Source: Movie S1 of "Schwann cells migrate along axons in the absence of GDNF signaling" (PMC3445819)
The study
The authors explant superior cervical ganglia (SCG, sympathetic) from mouse embryos (E15.5-18.5) onto a three-dimensional rat-tail collagen gel and film them. They test whether GDNF, a growth factor, has a role in the behaviour of Schwann cells on sympathetic axons, using an inhibitor of Src and Ret kinases (PP2) and GDNF knockout embryos.

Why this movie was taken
It is the control for a companion movie of an explant given PP2 at day in vitro (DIV) 0. This explant got no PP2; cultures in this assay receive nerve growth factor (NGF). The mouse strain of this explant is not stated. Single panel, transmitted light, greyscale, no fluorescent marker, so axons and Schwann cells must be told apart by shape. Imaging started at DIV1, one frame every 30 min; 80 frames, so about 40 h if every recorded frame is kept. No clock is printed. Scale bar 100 µm.

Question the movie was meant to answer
In a control explant, how do axons and Schwann cells behave in the gel around the ganglion over time?

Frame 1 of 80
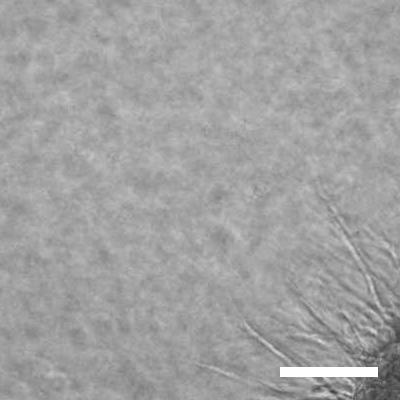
A sympathetic ganglion explanted from an embryo is sending its first axons into collagen. The dense tissue at the lower corner holds neuron cell bodies together with Schwann cell precursors or immature Schwann cells and other non-neuronal cells. At this age sympathetic neurons depend on NGF, which acts through TrkA to keep them alive and drive axon growth; growth cones pull on the collagen fibrils while microtubules extend behind them. In NGF-treated ganglion explants of this kind, other work saw axons grow out first and S100-positive Schwann cells migrate along them afterwards, with colonisation depending on neuregulin-1 type III and ErbB receptors (PMC3241675). The study asks whether GDNF, signalling through Ret or through other receptors that engage Src-family kinases, also contributes; without PP2, this explant shows the baseline.

At DIV1 the neurons have already begun outgrowth: thin, fairly straight processes radiate from the ganglion edge, the longest in focus reaching roughly 160 µm, and the gel beyond is empty of cells. The thicker ones are probably several axons bundled together, since single axons would be barely resolved here. I see no clearly separate spindle-shaped cell body on them, so Schwann cells have probably not yet moved far out, although short, thick profiles crowding the ganglion margin could be cells starting to emerge. Shape alone cannot settle that.

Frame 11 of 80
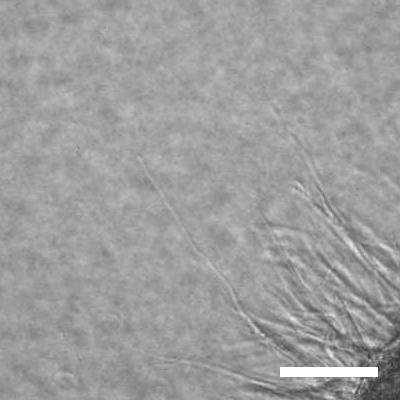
The neurons keep extending axons into the gel, and the outgrowth close to the ganglion thickens into near-parallel strands. The upper bundle lengthens fairly steadily, by about 80-90 µm over roughly 5 h. That pace of 15-20 µm/h fits growth cones pulling on collagen while microtubules and new membrane are added behind them, probably sustained here by NGF. The longest axon now shows about 300 µm beyond the ganglion. Roughly 100 µm of it came into view in the first hour, too fast for growth alone, so its fine distal part was probably already there but out of focus at the start.

Behind these leaders, two thicker strands acquire broad, arc-shaped refractile ends, each roughly 25-35 µm across, within half an hour at about 3 h. The ends lie some 145 µm from the ganglion and then hardly advance. A spread growth cone or the lamella of a Schwann cell or fibroblast could look like this, and a step into focus may exaggerate the suddenness. No distinct soma has separated, so Schwann cell migration remains unproven.

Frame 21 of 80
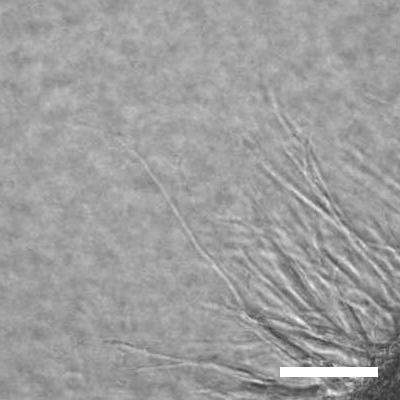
The neurons keep lengthening their axons at the tips while the older shafts stay put. The longest axon's shaft barely shifts over these 5 h, yet its visible end advances about 70 µm, and the lowest gains about 50 µm. This fits growth cones adding length distally while adhesion to collagen holds the shaft. The upper leader slows to roughly 20 µm, unless its faint tip leaves focus, while another process fanning out beside it gains about 70 µm. So each front sets its own pace. Some axons part from their bundles, and the lowest now shows two prongs, from either branching or defasciculation.

Among the shorter strands, a broad, tapered profile about 50 µm long becomes distinct from about 3 h and then moves little. At about 3.5 h a rounded, lamella-like outline some 35 µm across caps its outer end, in that frame only. This makes it the best Schwann cell candidate so far, lying behind the longest axons, but a spread growth cone or overlapping, defocused bundles could look similar. No cell can yet be followed migrating along an axon, so the gel front still appears axon-led.

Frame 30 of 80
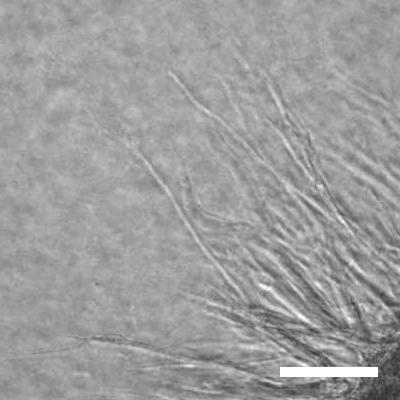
The neurons are still building the front of the outgrowth, and their growth cones advance in bursts. One axon or bundle beside the upper leaders gains about 100 µm, reaching its new end by roughly 3 h. Over the next 1.5 h the tip stays put while the shaft becomes more distinct, perhaps because follower axons join it, though focus could contribute. The lowest front gains a fine process of up to 100 µm, much of it late and probably partly a focus effect, whereas the longest axon has stalled or its tip has left focus.

A shorter axon turns sharply outward as it nears that long axon and then runs almost parallel to it. Its growth cone may be following the neighbour or aligned collagen fibrils.

Near the ganglion, a thick, blunt-ended profile about 60 µm long becomes refractile but barely advances. It could be a Schwann cell or a bundle; migration along axons remains undemonstrated.

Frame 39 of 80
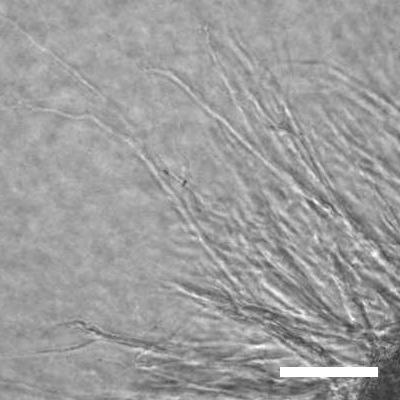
The neurons push their front well ahead, and the longest axon, which I called stalled or out of focus at frame 30, was evidently not finished. It now has two distal processes: a blunt-ended one whose tip sharpens by about 2.5 h and then gains roughly another 40 µm, about 20 µm/h, and a finer, straighter one that reaches the field edge by about 3 h, partly by coming into focus. They could be branches of one axon or two axons leaving a bundle. The neighbour that had turned outward touches this shaft within about 1.5 h, and its sideways bend fades as it comes to lie along it. This suggests adhesive bundling; in olfactory explants such zippering reflects axon-axon adhesion competing with axon tension (PMC5478281).

Along the upper bundle, a compact thickening moves outward roughly 50 µm in 4 h, unevenly. It is the first candidate for a Schwann cell migrating on axons, though a follower growth cone could look the same. The refractile profile near the ganglion dims without advancing, making it a weaker candidate.

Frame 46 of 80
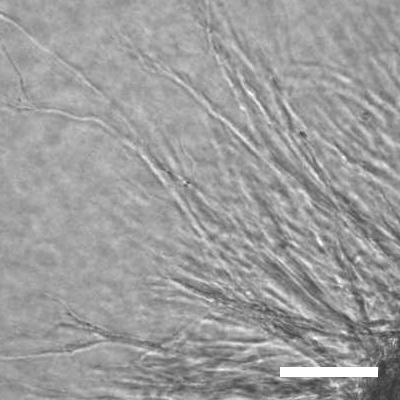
The neurons' growth cones are now splaying at several fronts, so single leaders give way to fans of fine processes. The leading middle bundle, a single curved end at frame 39, divides over roughly 2 h into several diverging tips and gains about 50 µm. Its neighbour reaches the field edge. Near the end of the longest axon's blunt-ended process, a fine side process starts as a stub of about 25 µm in the first hour and lengthens step by step to about 70 µm by 3 h. That steady pace, roughly 20 µm/h, fits real outgrowth: a branch made by a splitting growth cone, or a second axon leaving the bundle. Follower processes also begin to fill the gel behind that axon.

The compact thickening on the upper bundle stays put for about 3 h, then draws out into a streak pointing away from the ganglion. A Schwann cell pausing at a place where axons part and then extending a leading process would look like this, although a follower growth cone remains possible. The strands near the ganglion broaden without any clearly trackable soma, so the visible front is still axonal.

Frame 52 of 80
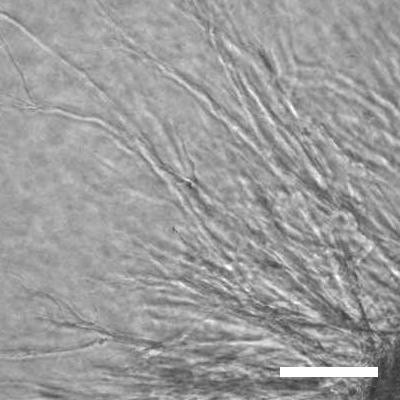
The outgrowth now contains the first strong signs of non-neuronal cells moving out behind the growth cones. Among the strands about 100-130 µm from the ganglion, a broad, rough-edged profile becomes distinct by about 1.5 h, and one lobe pushes roughly 20-25 µm farther by 3 h. That flat, irregular edge resembles an actin-driven lamella, so a fibroblast-like or satellite cell is as plausible as a spread Schwann cell; one cell or several cannot be told.

Along the upper bundle, the streak drawn out from the earlier thickening shortens into a compact body some 45 µm farther out by about 1.5 h. It then moves another 25 µm by 2.5 h, as a spindle about 30 µm long, and pauses. This is probably the frame 39 candidate continuing its journey by stretching forward and pulling up its rear, which makes a Schwann cell migrating on axons more likely. A dark spot already lay near its stopping point, so continuity is not certain, and identity is unproven.

The neurons still lead: the middle bundle reaches the field edge, the lower fan gains about 45 µm, and follower axons between them splay into the gel by up to 60 µm.

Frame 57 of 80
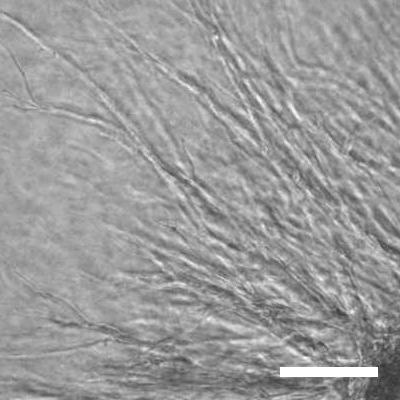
The neurons are now adding follower axons to the tracks laid by the pioneers, and bodies have begun to travel along those tracks. On the longest axon, a granular, refractile body gathers where the two distal processes part within the first half hour. It then elongates and moves onto the finer, straighter process, its front advancing about 50 µm by 2.5 h. A Schwann cell crawling along the axons would do this; so would the growth cone of a follower axon using the pioneer as an adhesive guide.

Near the lower fan's fork, an elongated thickening becomes distinct from about 1.5 h and barely moves yet. The bundle next to the longest axon also has stationary thickenings, one about 30-40 µm long. They suit Schwann cells stretched along axons, but locally widened or overlapping axons remain possible. Closer to the ganglion, splayed processes fill about 40 µm more gel, while the lower fan hardly advances.

The broad profile near the ganglion seems to push a lobe about 25 µm outward in the first half hour, then loses its outline among the strands. It may have moved on, thinned or left focus.

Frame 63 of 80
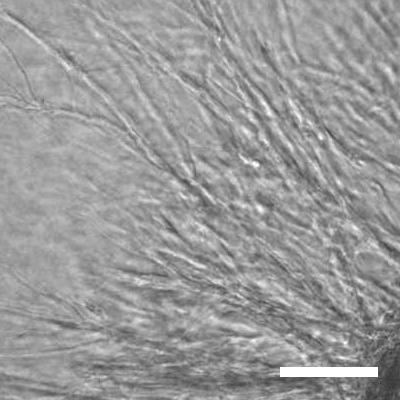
Bodies now move along tracks that axons laid earlier, at three places. On the longest axon, the travelling body continues outward on the finer, straighter distal process, covering about 55 µm in 2 h, then halts about 410 µm from the ganglion as an elongated thickening. Its speed of about 28 µm/h suits a Schwann cell or a fast growth cone; the shaft behind it stays thicker, as it would if a follower axon had been added.

On the lower fan, the elongated thickening leaves the fork and slides about 40 µm along the lower prong, condensing by 2 h into a dark body some 30 µm long. Behind it, a compact, rough-edged body appears near the fork by about 1 h and moves outward roughly 45 µm in 2 h, leaning toward the upper prong. Schwann cells using axons as an adhesive substrate would explain both, though follower growth cones are not excluded.

Among the middle strands, a spindle-like profile becomes distinct by 2 h, and a refractile arch about 25-30 µm wide comes and goes, perhaps a cell passing through focus. A small, very refractile body appears only at the end. The lower prong itself gains about 50 µm and reaches the field edge, while followers thicken behind the pioneers.

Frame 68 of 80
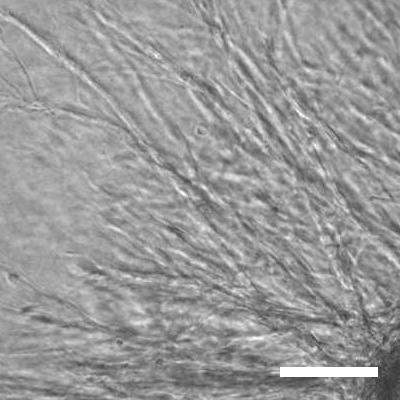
A cell now appears to be travelling out along the lower axon fan. Its compact, rough-edged body leaves the region of the fork and advances roughly 60-65 µm in 2 h, unevenly, while repeatedly elongating and contracting. Protrusion, adhesion and rear retraction on axons or collagen would produce such movement. At about 30 µm/h it outpaces the early axon fronts, so a Schwann cell is probable, although a large follower growth cone is not excluded. At about 2 h its outline forks, and by the end two small bodies lie apart, one on the upper prong and one just above the lower. A dividing cell, a cell breaking up, or two overlapping cells moving apart could each give this; Schwann cell division and death both occur in such explants (PMC3241675).

The elongated body on the lower prong is a separate one, already there before the compact body came level with it. It creeps about 20 µm farther in 2.5 h.

The neurons' follower bundles fill another 30-40 µm of gel, one ending in a broad tip. On the longest axon's straighter process, the thickening holds its place while the shaft just beyond it widens by about 30 µm, probably a follower axon or a cell process extending ahead. The refractile body I suggested was a rounded cell fades within about an hour, leaving its identity unresolved.

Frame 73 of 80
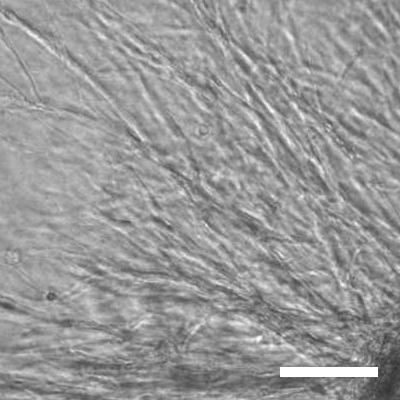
The elongated body on the lower prong keeps crawling outward, changing shape repeatedly, and reaches the field edge after roughly 40-45 µm in 2.5 h. That is about twice its pace in the previous interval, and pausing then advancing suits a Schwann cell moving on axons. The axon behind it shows no lasting thickening, which argues against a follower axon being laid down. It moves independently of the two small bodies seen at frame 68.

The small body on the upper prong turns refractile and pauses from about 1 to 2 h, then dims as the prong fades. It may be a cell rounding up or a growth cone withdrawing, though focus could mimic either. A dark round body between the prongs comes and goes, so it could be a rounded cell or cell debris.

The neurons' follower fronts gain little. Among the upper bundles, a fine process about 35 µm long appears in the first hour and persists, crossing the main axis: probably a neurite or cell protrusion leaving its track. The thickening far out on the longest axon's straighter process stays put.

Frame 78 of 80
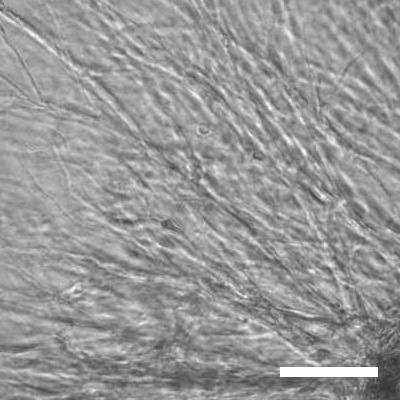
Cell bodies now stand out at several places within the axon network, so non-neuronal cells are probably settling into the outgrowth and not only crossing it. About 150 µm from the ganglion, a spindle-like profile and an ovoid one become distinct among the upper strands in the last hour. Another lens-shaped body, roughly 20-25 µm long, turns crisp between the middle strands at about 2 h, close to where the spindle-like profile of frame 63 lay, so it may be a resident cell shortening or coming into focus. Their size and alignment suit Schwann cells on axons, but I cannot trace the arrival of the upper pair, and changing focus may have revealed them.

The neurons are still extending followers: fine, wavy processes cross formerly open gel between the longest axon and the lower fan, reaching up to 80 µm past the previous front.

On the lower fan, the elongated body lingers at the field edge until about 2 h, then disappears. The small refractile body drifts some 35 µm sideways, off the prong's line, before vanishing. That favours a loose rounded cell or debris over the withdrawing growth cone I suggested. A refractile, compact body then sharpens near the fork, perhaps another follower cell.

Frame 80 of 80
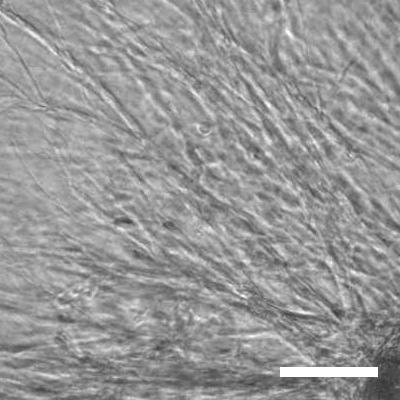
The axon network is largely stable over this last hour, while the clearest changes come from bodies lying among the axons. On the lower fan, the compact body near the fork stretches from about 20 to 40 µm within half an hour, mostly back toward the ganglion, and stays rough-edged and extended. That suits a Schwann cell spreading protrusions along axons or collagen, though two overlapping bodies are possible.

Between the middle strands, the lens-shaped body holds its place and a second, similar one sharpens about 50 µm farther out, where an elongated thickening has lain since about frame 72, so both are probably resident bodies. The spindle and ovoid among the upper strands lose their outlines, so my frame 78 suggestion that cells are settling there was too strong; they may have moved, flattened or left focus.

Over the whole movie, neurons build the scaffold first, followers thicken it, and probable Schwann cells later occupy and travel along it. This is the baseline for PP2; without markers, it cannot show GDNF's role.

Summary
Embryonic sympathetic neurons built an axon scaffold through collagen, and probable Schwann cells or other non-neuronal cells later moved through it. NGF, known to act through TrkA, presumably sustained this growth. At the start (DIV1), axons already reached at least 160 µm, with no separate cells visible. Early fronts advanced at 15-20 µm/h, lengthening at their tips while older shafts stayed put. By 14.5 h long, individually paced leaders crossed much of the field, and from about 18 to 25.5 h several reached its edge as others splayed into fans. Follower axons then thickened the tracks and filled the gaps until almost the end.

Bodies moved along existing axons at several places. One advanced on the upper bundle from about 16 to 19 h, paused, and probably went on from 22.5 to 25 h. Another left a branch point of the longest axon at about 27 h and travelled some 90 µm at about 28 µm/h until 30.5 h. On the lower fan, an elongated body covered about 100 µm between 28 and 36 h, at 8-17 µm/h, while a faster compact one advanced from 29 to 33 h before separating into two. By 39.5 h several compact bodies lay among largely stable axons.

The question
The movie answers partly. Axon behaviour is clear: neurons lead into empty gel (frames 1-30), extend far ahead and bundle or splay (30-52), then add followers (57-80). Schwann cell behaviour is only suggested: bodies with suitable shape, pace and alignment move along existing axons on the upper bundle (33-51), longest axon (53-62) and lower fan (57-73). This fits axons first, cells following, the order reported with S100 staining in this type of explant (PMC3241675). However, follower growth cones, fibroblasts and focus changes remain alternatives, and no cell was followed from ganglion to front. The movie supplies a baseline for PP2 but tests neither Src, Ret nor GDNF.

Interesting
1. The compact lower-fan body repeatedly elongated and contracted, outpaced early axons, then became two (frames 63-68). It could be a Schwann cell cycling between protrusion and rear retraction, then dividing or breaking up. Confidence is moderate for migration, low for identity and division. Film Sox10- or Plp1-reporter cells with a nuclear label and labelled axons at shorter intervals, and inhibit myosin II.

2. An axon that had bent sideways came to lie along the longest axon (frames 30-39). This suggests adhesive zippering, which in olfactory explants reflects adhesion competing with tension (PMC5478281). Confidence is moderate, since depth is unresolved. Confocal imaging with L1- or NCAM-blocking antibodies, or laser cutting, would test it.

3. Travelling bodies left different traces. The longest axon's straighter process stayed thicker after the body passed (55-80), whereas the lower prong showed no lasting thickening (57-73). The first may be a follower growth cone laying down an axon, the second a migrating cell. Confidence is low to moderate, since focus also changes contrast. Sparse axon labelling with a Schwann cell reporter would separate them.

